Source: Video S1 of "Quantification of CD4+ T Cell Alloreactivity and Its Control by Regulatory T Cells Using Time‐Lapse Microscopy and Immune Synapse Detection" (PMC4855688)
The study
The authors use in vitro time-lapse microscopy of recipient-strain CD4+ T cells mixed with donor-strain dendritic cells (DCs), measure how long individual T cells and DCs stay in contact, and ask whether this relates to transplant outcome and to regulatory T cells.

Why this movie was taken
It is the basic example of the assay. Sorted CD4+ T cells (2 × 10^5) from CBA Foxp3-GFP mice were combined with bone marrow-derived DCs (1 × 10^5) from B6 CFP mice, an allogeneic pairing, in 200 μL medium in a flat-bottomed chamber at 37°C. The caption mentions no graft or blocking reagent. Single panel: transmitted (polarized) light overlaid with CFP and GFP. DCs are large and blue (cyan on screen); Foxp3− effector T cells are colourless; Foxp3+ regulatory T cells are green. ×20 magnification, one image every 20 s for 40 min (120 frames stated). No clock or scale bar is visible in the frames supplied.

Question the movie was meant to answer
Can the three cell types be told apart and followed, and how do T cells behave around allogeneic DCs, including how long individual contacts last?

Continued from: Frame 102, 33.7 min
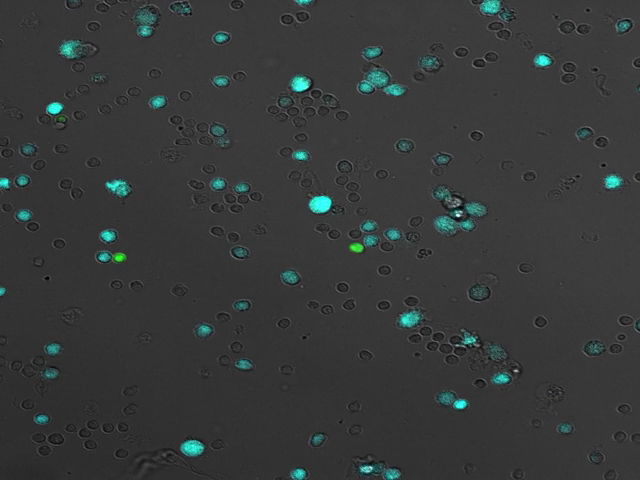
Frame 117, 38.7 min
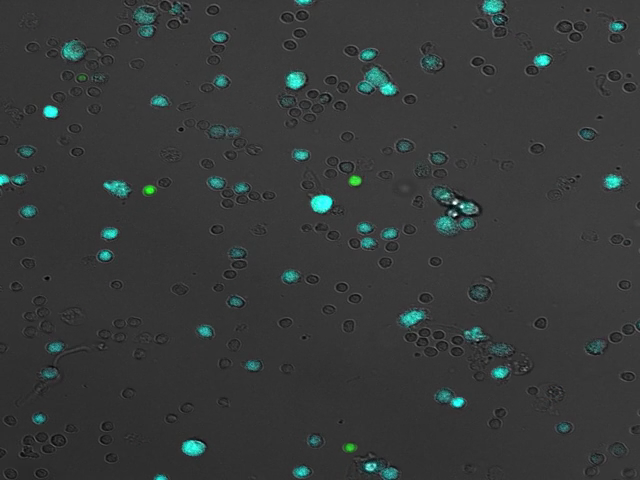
All three Tregs that were near DCs at 33.7 min move on. The bright one touching a DC's side separates by about 35.3 min and drifts roughly four cell widths more, with an unlabelled T cell keeping nearly constant spacing beside it. The dim Treg slips round its bright DC and is clear by 36.0 min, so its long stay was probably mostly obstruction. The third passes the DC chain, then stalls by 38.0 min against a larger, faintly CFP-positive cell, too briefly to show adhesion. A newly arrived Treg makes no clear DC contact.

DC–DC contact lasts better. Left of centre, the once-drifting dim DC that met its partner at about 31.0 min slides from that partner's upstream side to its far side by 36–37 min and stays there through 38.7 min. Drift had carried this DC freely before and should have carried it away, so this favours adhesion, though no junction is resolved. Debris sweeps past rapidly while most DCs, and many T cells packed beneath them, stay put, as expected of adhesion, crowding or slower flow near the floor.

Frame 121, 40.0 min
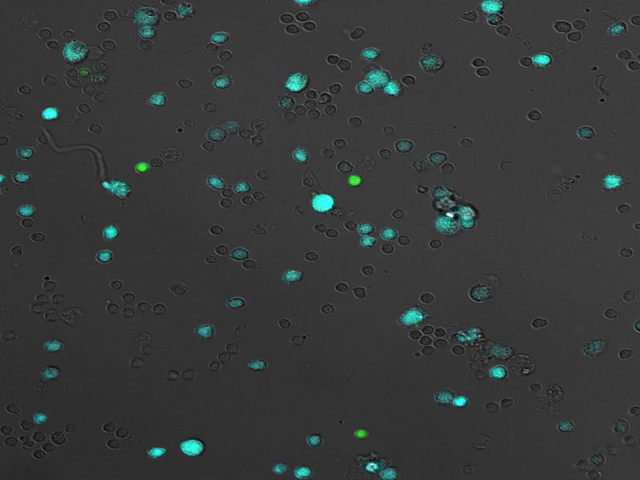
The central Treg now gives better evidence of a hold, having stayed almost fixed beside the larger cell since about 37.3 min while nearby T cells drift on. That cell carries faint CFP, above the level in most unlabelled cells, so it is probably a CFP-low DC, though autofluorescence could mimic this. In contrast, the Treg left of centre moves farther from the DC where the first Treg began, an unlabelled T cell keeping pace nearby. The dim Treg shifts only slightly within a T-cell group, beside a granular, faintly CFP-positive cell, where crowding could slow it.

The once-drifting dim DC remains against its partner, about 9 min after they met and on the far side for over 3 min, strengthening the case for DC–DC adhesion. Debris passes over another DC without displacing it, consistent with DC attachment to the floor and faster flow above.

By the end, DCs and Foxp3+ T cells can usually be followed, but unlabelled cells remain ambiguous. Most touches by freely drifting T cells and Tregs last seconds to about four minutes, whereas several unlabelled T cells in the packed group by the strand-associated DC have kept their places for over ten minutes. Drift and crowding prevent duration alone from showing allorecognition.

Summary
This culture brings CBA CD4+ T cells together with allogeneic B6 DCs, where lasting contact would need adhesion and perhaps TCR recognition of foreign MHC. Encounters arise from two sources: DCs reshape and crawl, probably by actomyosin, and T cells drift in one common direction throughout, up to about one cell width per minute in open areas. Early on (0–9 min), one DC below the centre repeatedly meets and leaves T cells within minutes while alternating between two-lobed and compact shapes. Tregs mostly touch and leave: the first is off its DC by 3.3 min, another slides around a DC from 9.0 min and is gone by 12.0 min. Firmly attached DCs, including the large central one, act as barriers: T cells at DC rims lie on the upstream side about 2.5 times as often as downstream. Debris sweeping past at 25–28 min supports flow as a major driver. Late on, a dim Treg lingers beneath a DC for about four minutes but is clear by 36.0 min. DC–DC contacts last longer: a drifting DC docks on another at about 31 min and stays to the end, and a lower-right pair holds for all 40 min.

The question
Partly answered. CFP-expressing DCs and Foxp3-GFP Tregs can usually be told apart and followed (0.0, 4.0, 9.3 min). Foxp3− T cells are identified only by lacking label, so CFP-low or dying cells can be confused with them. Contacts fall into two kinds. Touches by drifting cells last seconds to minutes, and no Treg kept a clear contact with a bright DC beyond about four minutes; in a similar assay, Treg contacts with DCs were called long above 400 s (PMC2726439). In contrast, several unlabelled T cells in the group by the strand-associated DC stay for over ten minutes, one at a DC's rim from about 13 to 33 min. Upstream crowding confounds these durations. The companion movie, with T cells from rejecting mice, shows no such common drift, so contact times in the two cannot be compared directly. Without a syngeneic comparison this movie cannot show allorecognition.

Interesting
Individual T cells stay packed between the strand-associated DC and the DC below it while others drift past, even after the lower DC turns ragged and loses CFP at 32–34 min. This could mark a locally adhesive site, built from DC membrane or matrix-like debris, or a trap sheltered from flow. Retention is certain; its cause is not. Imaging without flow, with LFA-1 or MHC class II blockade, would separate these.

A lower-right DC, bright at 0.0–9.3 min, loses its CFP gradually between about 16 and 21 min while neighbours keep theirs, leaving a granular remnant to 40.0 min. A leaking membrane is likely, but phototoxicity, poor culture health or T-cell killing could cause it. A viability dye, DC-only cultures and reduced light exposure would help.

DCs differ in attachment: some stay fixed for 40 min, others crawl through two-lobed and compact forms, and one drifts freely until another DC holds it. This may reflect maturation state and could bias contact duration, since mobile DCs break contacts themselves. The difference is clear, its link to maturation a guess. Actin reporters, maturation markers and flow-free imaging could test it.

